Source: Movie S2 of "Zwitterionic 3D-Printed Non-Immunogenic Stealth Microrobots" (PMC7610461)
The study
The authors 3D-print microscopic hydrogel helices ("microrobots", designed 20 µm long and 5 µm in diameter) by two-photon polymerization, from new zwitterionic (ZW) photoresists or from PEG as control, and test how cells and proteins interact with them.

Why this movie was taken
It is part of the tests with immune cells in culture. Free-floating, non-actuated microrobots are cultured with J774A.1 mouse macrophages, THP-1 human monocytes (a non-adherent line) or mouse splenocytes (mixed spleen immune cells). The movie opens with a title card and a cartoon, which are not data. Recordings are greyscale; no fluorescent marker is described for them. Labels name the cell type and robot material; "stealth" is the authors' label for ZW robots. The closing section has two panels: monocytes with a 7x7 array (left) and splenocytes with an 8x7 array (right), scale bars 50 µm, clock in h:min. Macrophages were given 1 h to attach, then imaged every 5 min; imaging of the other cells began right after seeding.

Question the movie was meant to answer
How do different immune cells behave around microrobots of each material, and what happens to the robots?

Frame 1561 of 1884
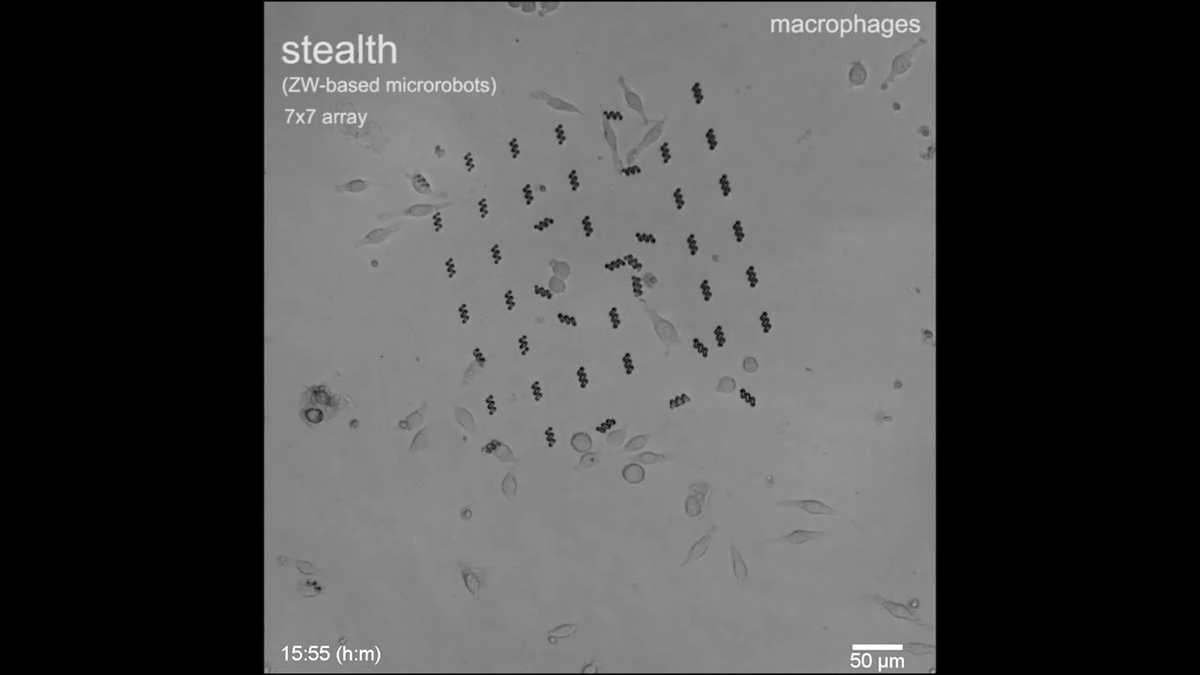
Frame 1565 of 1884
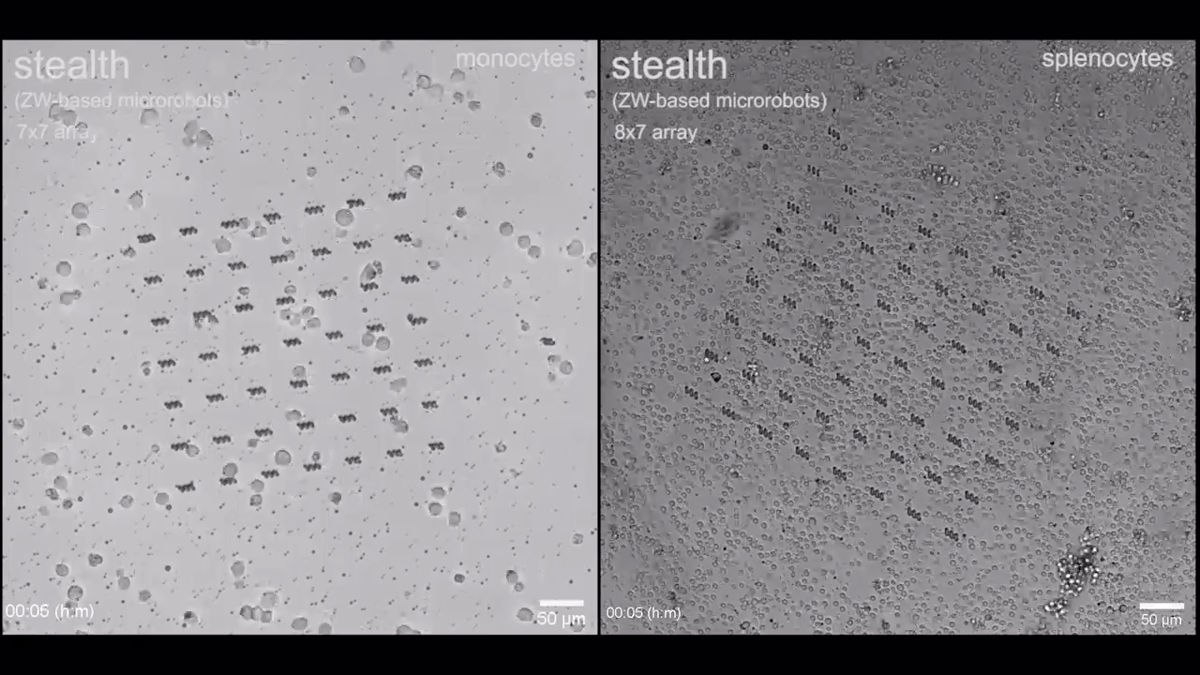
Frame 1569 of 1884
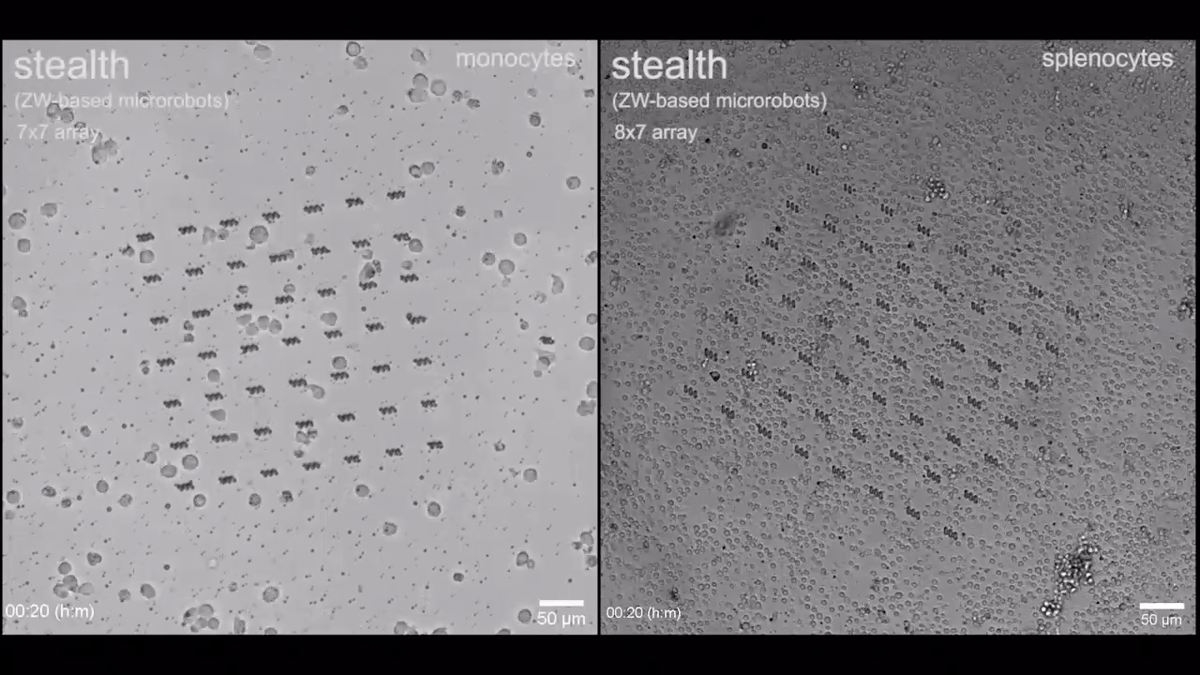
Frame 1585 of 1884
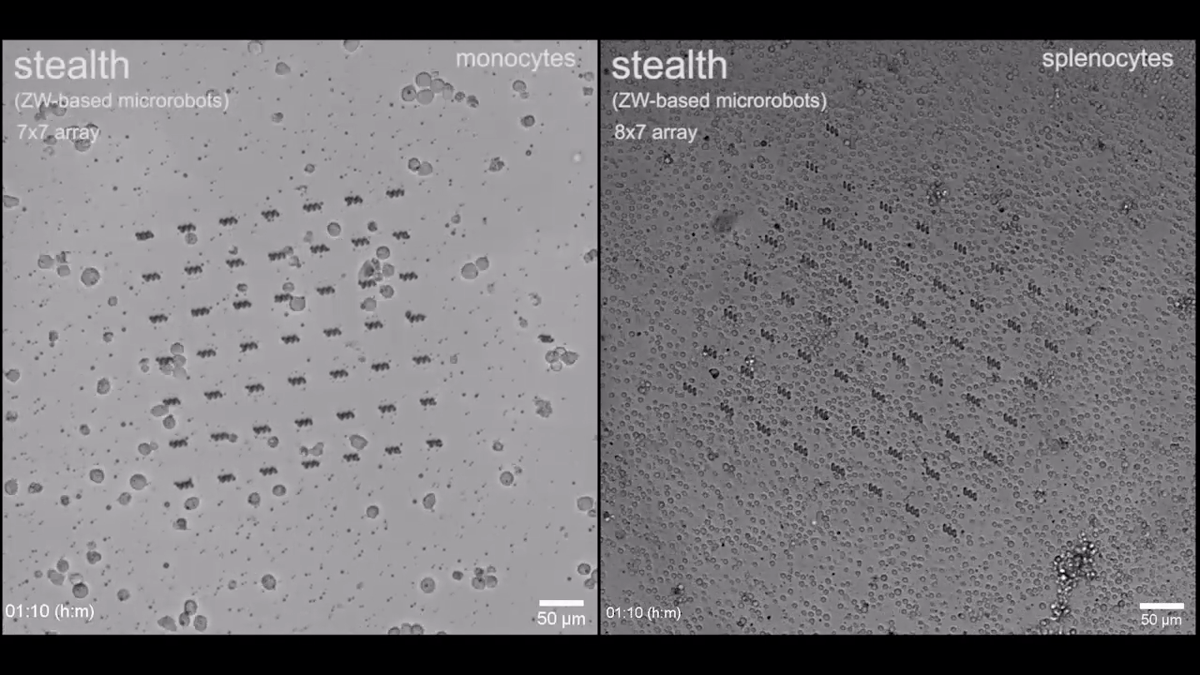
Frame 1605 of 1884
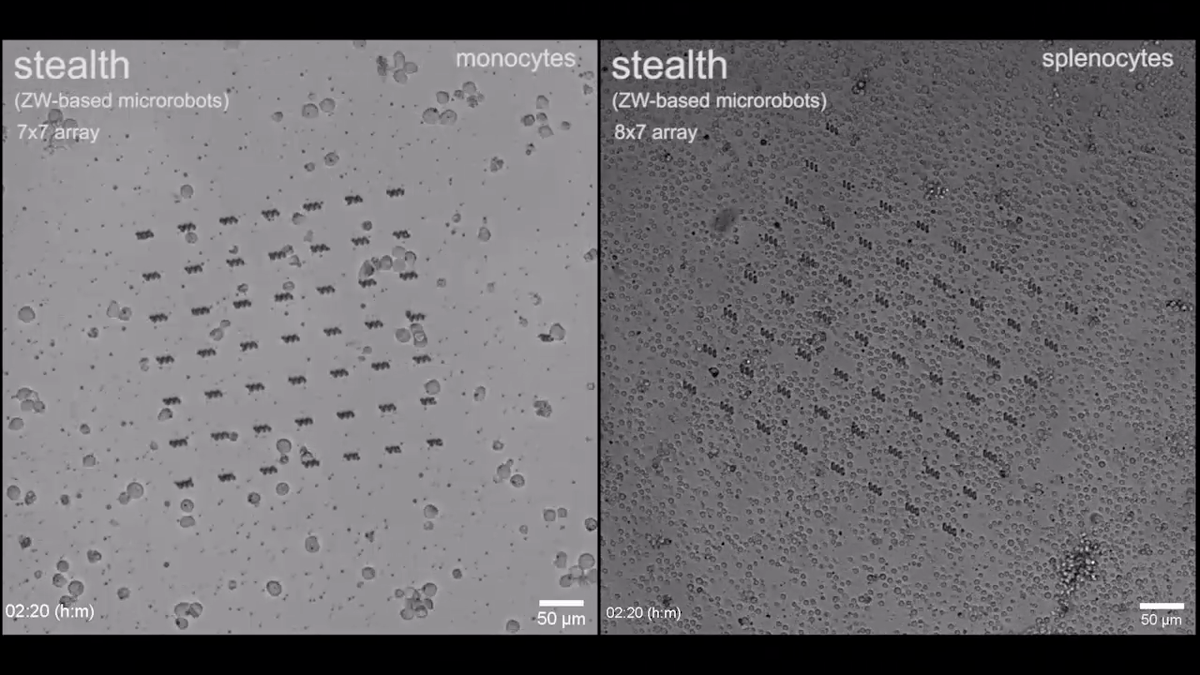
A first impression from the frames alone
A recently divided macrophage may take up a ZW helix late. Frames: a daughter cell stays by the helix for hours and spreads along its side at 15:15. From 15:25 to 15:55 the whole helix lies dimmer within the compact cell's outline, shifted about 9 µm. This resembles the PEG capture and conflicts with the 'not phagocytosed' caption. Known: adsorbed protein can promote phagocytosis. Inference: slow local fouling, or re-spreading after division, may have turned a stalled contact into wrapping. The helix could instead be held above or below the cell.

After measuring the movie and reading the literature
A stealth microrobot may be swallowed late
In one of 49 "stealth" hydrogel helices, after about 15 hours of harmless contacts, a macrophage pulls the helix off its spot, turns it and holds it within its own outline until the clip ends; this looks like a rare late uptake, but the flat greyscale movie cannot show whether the helix is really inside the cell.

Enclosure could not be proved: the movie has no depth or membrane label, and one test for cytoplasm beyond both ends of the helix did not support full surround. What follows concerns one helix of 49 in one array.

Macrophages first touch an object and then may wrap it. Zwitterionic helices are meant to be touched and let go. For 15 h the corner helix behaves so: cells touch or pass it in at least six sampled frames, one divides beside it at 11:15, and a daughter stays against it for four hours without moving it. At 15:15 this cell lies along the whole helix. Ten minutes later the helix has shifted 11 µm and turned about 40°, and it lies within or flush with the outline of a compact cell. It stays so in all four remaining frames, about 18% dimmer. Across 3,702 helix observations no other helix is so covered for so long, though I set that cut after seeing the data. Static helices fit to 0.4 px, so drift is excluded.

Two facts limit the reading. Another helix here was held on a cell for about two hours and then freed. And one long side of the corner helix borders the cell edge with no cytoplasm between. I give engulfment about 60% and holding without uptake about 35%. The movie's PEG capture looks similar, but Fig S16 shows what appears to be the same sequence and calls that robot red-cell-membrane-coated, so it is not a clean control.

No cause was tested. Protein fouling was not measured, division was four hours earlier, and the small size of this helix is a hint from one case.

The paper allows for such an event: it reports under 2% uptake per contact for this material. Its array text and the S13 caption nonetheless say none was taken up. The S13 panel labelled 24 h matches movie frame 1541, clock 15:05, with a median error of 0.38 px (13 of 15 helices within 2 px), and the cells match by eye. That is the last decoded frame before the helix is pulled along the cell, so the figure cannot show what followed. Label and clock disagree; I cannot say which is right.

Stalled then completed uptake is known for long fibres, and attachment without internalisation for rods. What is left as new is one timed candidate exception to stealth, which qualifies the "none" in the caption without contradicting the reported rate.

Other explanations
1. Held on top of, under, or partly wrapped by the cell, with later release possible: about 35%. For: the top-edge helix lay on a cell around 08:05-10:05, was turned and shifted, then stood clear by 10:45; the corner helix is flush with one cell edge and fails the two-tip test. Against: the carried helix protruded in the frames zoomed and never gave a sustained run in the ring test.
2. Lifting or defocus: can account for the dimming, since a helix later freed also varied between 0.58 and 0.72. It does not explain the shift and containment.
3. Drift, splice or compression artefact: about 2%. Static helices fit within 0.4 px; no repeated frames.
4. Cause, if it is uptake: chance rare uptake within the paper's <2%, unusually small helix, slow fouling, post-division re-spreading. None was tested; the first needs nothing extra.

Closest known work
Nearest: PMC7610461 (source, opened): same array and cells; gives <2% ZW uptake per contact. Left as new: one candidate event with its timing and about 15 h contact history, and that S13 stops just before it.
PMC12998087 (opened): NR8383 macrophages on silver fibres; uptake stalls, a pseudopod extends along the shaft, and internalisation follows within about 38 min. Same: extension along a long object before enclosure. Different: bare, longer, bent fibres; no low-fouling surface.
PMC5689517 (opened): 12 µm IgG-coated rods attach to macrophages but stiff ones are poorly internalised. Same: attachment and internalisation are separate steps. Different: opsonised, population data.
PMC3430961 (abstract only): macrophage division after Candida uptake; reverse order.
No openly licensed paper found on late macrophage uptake of a zwitterionic micro-object.

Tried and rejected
Dimming alone as proof: rejected. Cell segmentation: merged with the neighbouring cell in most frames, areas not used. Its ring values (0.34-0.47 before, 0.47-0.61 during and after) overlap at 1541 and 1549 because of a poor background estimate; replaced by the array-wide test. Two-tip test: failed for the corner helix and had no positive case. Ring test on the control capture: mask lost, so no positive control. First registration to S13 used a wrong corner match, corrected in a check. Bottom-left helix at 1561: displaced, dimmer (0.67 to 0.55), overlapping a cell, but one frame and protruding; not counted. Mid-left helix: touched and tilted, not enclosed. "Smallest helix" is the lowest of 49 objects at frame 1129; that list includes one border artefact, and at 1437 one smaller object (36 px), whose identity I did not check, ranks below it.

